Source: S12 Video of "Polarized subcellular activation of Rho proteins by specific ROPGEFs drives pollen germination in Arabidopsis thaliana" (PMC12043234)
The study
The authors film Arabidopsis thaliana pollen germinating in vitro on solid agarose germination medium. They ask what ROPGEFs, proteins that activate the ROP small GTPases, do as a pollen grain starts to form a pollen tube. GEFs have a conserved catalytic PRONE domain flanked by variable N- and C-terminal regions.

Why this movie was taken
It belongs to a set of truncated, swapped and mutated GEF constructs used to test which protein parts affect where a GEF is found. Here only the C-terminal region of GEF8, without the rest of the protein, is fused to the yellow fluorescent protein mCitrine and expressed from the GEF8 promoter. Yellow shows where this fragment is. The plant background is not stated for this construct. Single-panel confocal movie, one frame every 30 s; the printed clock runs from -15.0 to 5.0 min, with time 0 set by the authors as the beginning of pollen tube emergence. Scale bar 10 µm.

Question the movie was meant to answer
Where in the pollen grain is the GEF8 C-terminal fragment, and does its distribution change before or during germination?

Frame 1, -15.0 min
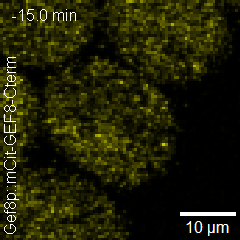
The central pollen grain, packed among neighbours on the agarose medium, is rehydrated or rehydrating and has not yet visibly chosen an exit point for its tube. Its large vegetative cell, which encloses the sperm cells, builds that tube. To do so it must turn a roughly symmetrical plasma membrane into one with a single growth site. In pollen generally, ROP GTPases mark such a site: ROPGEFs load them with GTP through the PRONE domain, and active ROP then directs actin and secretion there. Full-length GEFs can concentrate at the membrane, and their variable termini are thought to control activity and targeting.

This fragment has no PRONE domain, so it should not activate ROP itself. The experiment asks whether the C-terminus alone carries enough information to reach the germination site.

Fifteen minutes before emergence, mCitrine-GEF8-Cterm is spread through the grain's interior, with no continuous rim or polar cap, and neighbouring grains look similar. That fits a soluble cytoplasmic protein. The somewhat stronger signal along one side is broad and internal, probably reflecting uneven cytoplasm, while weaker areas may be vacuoles or other organelles. The signal is weak enough that single bright pixels cannot be read as puncta, and autofluorescence may contribute.

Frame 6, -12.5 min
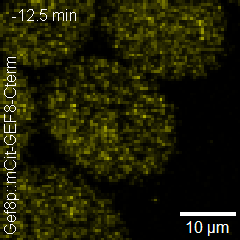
The grain keeps the GEF8 C-terminal fragment in its interior, and no germination site is visible yet. mCitrine remains spread through the cytoplasm, with no lasting rim or cap at the plasma membrane, and the grain's outline shows no bulge. Brief bright spots near the edge do not persist from one frame to the next, so they are not evidence of recruitment.

The broad, stronger internal region does persist for much of these 2.5 minutes, though it is less distinct by the end. It therefore probably reflects real internal organisation, such as cytoplasm with fewer vacuoles or storage organelles. Some fragment in the vegetative nucleus is another possibility, since a small fusion protein may enter it, but no nuclear marker is present to test this.

A freely soluble protein this small should explore much of the grain within minutes. The lack of build-up thus suggests that the membrane offers few strong binding sites for this fragment at this stage, rather than that delivery is too slow.

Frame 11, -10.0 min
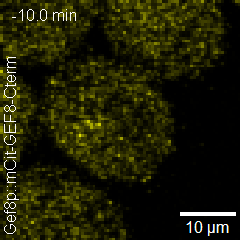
The grain still holds the GEF8 C-terminal fragment in its cytoplasm, with no sign ten minutes before emergence that the plasma membrane has begun to collect it. mCitrine forms no lasting rim or cap, and the grain's outline shows no bulge.

The stronger internal region recurs on the same side of the grain through these 2.5 minutes and is distinct again now, so its fading in the last interval was probably noise or a small focus shift. Its brightest cluster appears only in the latest frame and lies inside the cell, so it is not yet evidence of recruitment. A paler zone beside it suggests that vacuoles or storage organelles exclude the fragment there, leaving more cytoplasm on the brighter side. The vegetative nucleus remains an untested alternative.

If polarity proteins are already gathering at a future exit site, which this movie cannot show, they are not visibly drawing the isolated C-terminus with them.

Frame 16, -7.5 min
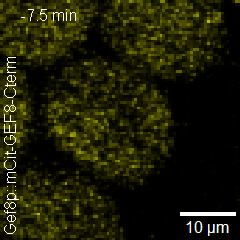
The grain still keeps most of the GEF8 C-terminal fragment in its cytoplasm 7.5 minutes before emergence, with no bulge and no clear cap at the plasma membrane. The bright internal cluster at -10.0 min dispersed into the surrounding signal within about a minute, so it was not a stable compartment or recruitment site.

The same side of the grain stays richer in mCitrine, but its strongest signal now lies nearer the cell edge, as a patchy band several micrometres long. This is hinted at half a minute earlier but clear only now. Cytoplasm shifting as vacuoles and organelles move could produce it, as could a small focus change; weak membrane association is possible too. The band is broad, grades into the interior and barely exceeds the flicker, so I favour redistributed cytoplasm. Recruitment would require it to persist and sharpen at one place. A vegetative nucleus explains this edge signal less well, though it could still contribute deeper inside.

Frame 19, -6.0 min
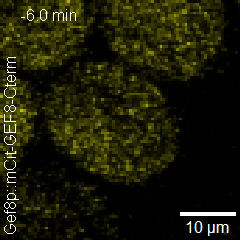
The grain still has not gathered the GEF8 C-terminal fragment at its membrane, and the edge band seen at -7.5 min fails the test of persisting and sharpening. Within half a minute the strongest mCitrine on that side lies deeper in the cell again, and by -6.0 min it is a broad, patchy region grading from interior to edge. This supports shifting cytoplasm or a small focus change over membrane binding.

A paler zone beside the rich region remains through the interval, though its shape varies. Large vacuoles or storage organelles probably exclude the fragment there, while the remaining cytoplasm lets it mix. The outline shows no bulge.

One neighbouring grain loses about 60% of its signal between -7.0 and -6.0 min while the others do not, so general bleaching is unlikely. Its outline stays within about a micrometre of where it was as it dims, which fits a grain that has lost soluble contents, perhaps by bursting, better than one that has tilted out of focus; neither the rupture nor the spill is in view. The central grain shifts by almost 1 µm in the same minute while the neighbour on its other side stays put, as if the packing had given way. Its small change in outline therefore cannot be read as swelling.

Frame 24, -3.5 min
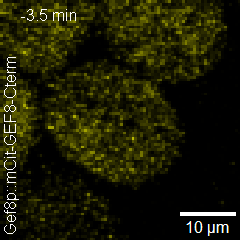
The grain is now within four minutes of emergence and still keeps the GEF8 C-terminal fragment inside the cell rather than at a membrane site. mCitrine forms no lasting cap or rim, and no bulge stands out. The margin facing open medium reaches about 1 µm farther at -3.5 min, but in that frame alone, so it cannot be read as growth.

The fragment-rich region stays on the same side and keeps rearranging: it is broad at -5.5 min, broken into patches nearer the edge at -5.0, then gathers into a compact, rounded area several micrometres across by -4.0 before its border blurs again. That shape makes the vegetative nucleus a somewhat better candidate than before, although a vacuole-poor pocket of cytoplasm fits equally well.

If the site-selection machinery is already assembling, which is likely this close to emergence but unseen here, the C-terminus alone is not detectably retained by it. Weak binding could still be hidden by the noise.

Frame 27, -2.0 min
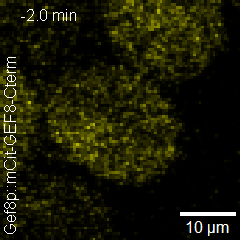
The grain still holds the GEF8 C-terminal fragment in its interior two minutes before emergence, with no lasting cap or rim and no clear bulge. The fragment-rich region is compact at -3.0 min, then broad and patchy, but it stays on the same side and again grades inward from the edge. This persistence points to a lasting internal asymmetry, probably vacuole-poor cytoplasm or the vegetative nucleus, rather than membrane recruitment. A small bright patch at the opposite margin appears only at -2.0 min, so it needs to persist before it means anything.

A second adjacent grain loses about half its signal between -3.0 and -2.5 min and is down to roughly 30% by -2.0, with its outline nearly in place. At -2.5 min the previously dark gap between it and the central grain fills with a faint haze, which has mostly gone half a minute later. Fluorescent contents spilling from a burst grain would explain both, although no rupture is visible; a tilt would not readily fill the gap. The haze also blurs the central grain's nearest border, so that border cannot be used to judge whether the fragment is leaving that side.

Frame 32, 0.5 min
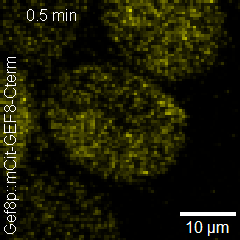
The grain has reached the authors' start of tube emergence with most of the GEF8 C-terminal fragment still in its cytoplasm. At 0.5 min the margin opposite the fragment-rich region looks slightly more angular and protruding, and a patch of mCitrine about 4-5 µm long lies along it. This is a candidate exit site, but the change in outline is small. The patch is clear in only this frame and follows no visible build-up before time 0, so late, weak recruitment is possible. Cytoplasm moving into a young bulge would look similar, because a soluble protein fills whatever space opens. The patch must persist at the tip, above the cytoplasmic level, to count as targeting.

The small patch seen on this side at -2.0 min did not persist and lay elsewhere along the margin. The fragment-rich region stays in place, compact and rounded at -1.5 and -1.0 min, which keeps the vegetative nucleus or a vacuole-poor pocket as explanations. Its position away from the candidate site argues against it marking the exit.

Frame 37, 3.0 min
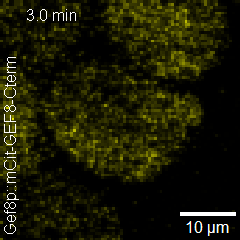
The grain is now pushing out its tube, at the candidate site from 0.5 min, and the GEF8 C-terminal fragment enters the bulge with the cytoplasm. The margin is only slightly pointed at 1.0-1.5 min, then forms a clear blunt dome by 2.0 min. By 3.0 min the dome is about 5-6 µm wide and reaches roughly 3 µm beyond the earlier margin, while its neighbour barely moves. Turgor probably drives this expansion where the wall has yielded, while secretion supplies membrane and wall material.

The edge patch at 0.5 min fades by 1.0 min, so it fails the persistence test. Brighter mCitrine returns in the bulge at 2.0 min, but it then spreads through the dome at about the level of other cytoplasm-rich areas, roughly 1.4 times the grain's average, without a lasting cap at the tip membrane. A soluble protein filling new space explains this best; weak enrichment remains possible.

The fragment-rich pocket on the opposite side starts to fade as the tube emerges, losing nearly a fifth of its signal since just before time 0 and spreading along the grain's flank. That loosening suits cytoplasm being redistributed toward the growing tube better than a fixed nucleus, though the pocket could also be leaving the focal plane.

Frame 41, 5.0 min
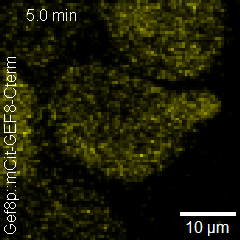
The pollen tube is now clearly elongating, and the cytoplasm carrying the GEF8 C-terminal fragment fills it to the tip. Its tip advances about 3 µm in two minutes, while the neighbour's edge stays put. Turgor and secretion probably sustain this growth, but the tip's uneven steps between frames are too small to be read as growth pulses.

mCitrine climbs steadily in the tube's outer 3-4 µm, from about 1.4 times the grain's average at 3.0 min to about 1.7 times by 5.0 min, when the apex outshines the richest cytoplasm left in the grain by about a fifth. This lasts longer than earlier patches, so weak apical enrichment deserves more weight than before. However, the zone is diffuse, grades back into the shank and has no resolved membrane cap, so an apex of dense cytoplasm with few large organelles could also produce it.

The pocket on the opposite side continues to fade and is no longer richer than the grain's flank, so the apex has replaced it as the brightest part of the cell. Throughout, the fragment is mainly cytoplasmic, with no resolved membrane cap before emergence, suggesting that the isolated C-terminus is insufficient for strong early targeting.

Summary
The pollen grain's vegetative cell must choose one membrane site and push a tube through it. In other work, ROPGEFs activate ROP GTPases through the PRONE domain, and active ROP directs actin and secretion. The isolated GEF8 C-terminus lacks that domain, so it tests targeting alone. From -15.0 to -0.5 min the fragment stayed in the grain's interior, with no lasting rim or cap. One side remained richer in fragment, probably because it held vacuole-poor cytoplasm or the vegetative nucleus. Brief edge signals, such as the band at -7.5 min, did not persist. Two neighbours each lost well over half their signal within a minute (-7.0 to -6.0 and -3.0 to -2.0 min) with outlines nearly in place, probably by losing their contents; the second left a brief haze in the gap beside it. At 0.5 min the margin opposite the rich side became slightly angular and carried a patch that faded by 1.0 min. A blunt dome formed there by 2.0 min, and by 5.0 min the tube reached about 6 µm beyond the 0.5 min margin. Turgor and secretion probably drove this growth. As fragment-containing cytoplasm filled the tube, the rich pocket faded by about a quarter and the tube apex became the brightest region, at about 1.7 times the grain's average.

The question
The GEF8 C-terminal fragment is mainly cytoplasmic, and this grain shows no resolved build-up at the future exit site before emergence (-15.0, -10.0 and -3.5 min). During germination its distribution changes chiefly because cytoplasm enters the tube. The transient patch at 0.5 min and the diffuse apical brightening by 5.0 min leave weak or late enrichment possible. In the companion movie of full-length GEF8, the membrane near the later exit is about 1.2-1.4 times as bright as the interior for several minutes around -12 min, an enrichment that would still be visible at this movie's noise level, and the young tube reaches 2.0-2.5 times the grain's level, well above the 1.4-1.7 seen here. The movie therefore argues clearly against strong early recruitment but cannot exclude weak binding, given one grain and no membrane marker. The C-terminus alone appears insufficient. It may still help within a whole GEF: in companion movies GEF12 carrying the GEF8 C-terminus brightens near the exit site before emergence and at the tube tip afterwards, while GEF8 without its C-terminus shows only a weak tip signal, though each is a single grain. Similarly, an isolated RopGEF12 C-terminus is cytoplasmic in tobacco pollen tubes, yet suppresses the effects of excess PRK2, probably by competing for this receptor kinase (PMC3871813).

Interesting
1. The tube emerges roughly opposite the fragment-rich region, which was present from -15.0 min and faded after emergence. In other Arabidopsis pollen, F-actin gathers at the periphery opposite the future exit within half an hour before germination, in 35 of 38 grains (PMC4404733), so the grain's interior may already be polarised here. I am fairly sure the asymmetry is real, but unsure of any link. Nuclear, vacuolar and actin markers, with the angle to the exit measured in many grains, would test it.

2. The apical zone outlasts earlier patches, filling the outer 3-4 µm by 5.0 min. It could reflect organelle-poor cytoplasm or weak binding to tip membrane or vesicles. I favour cytoplasm, with low confidence, because the apex finally outshines every other cytoplasm-rich area. Ratio imaging against free fluorescent protein, plus FRAP, would separate these.

3. The tube exits on a side facing open medium, though near a neighbour. Aperture position, access to medium or local contact could bias site choice. One grain makes this speculative. Staining apertures and comparing isolated with crowded grains in controlled orientations would test it.

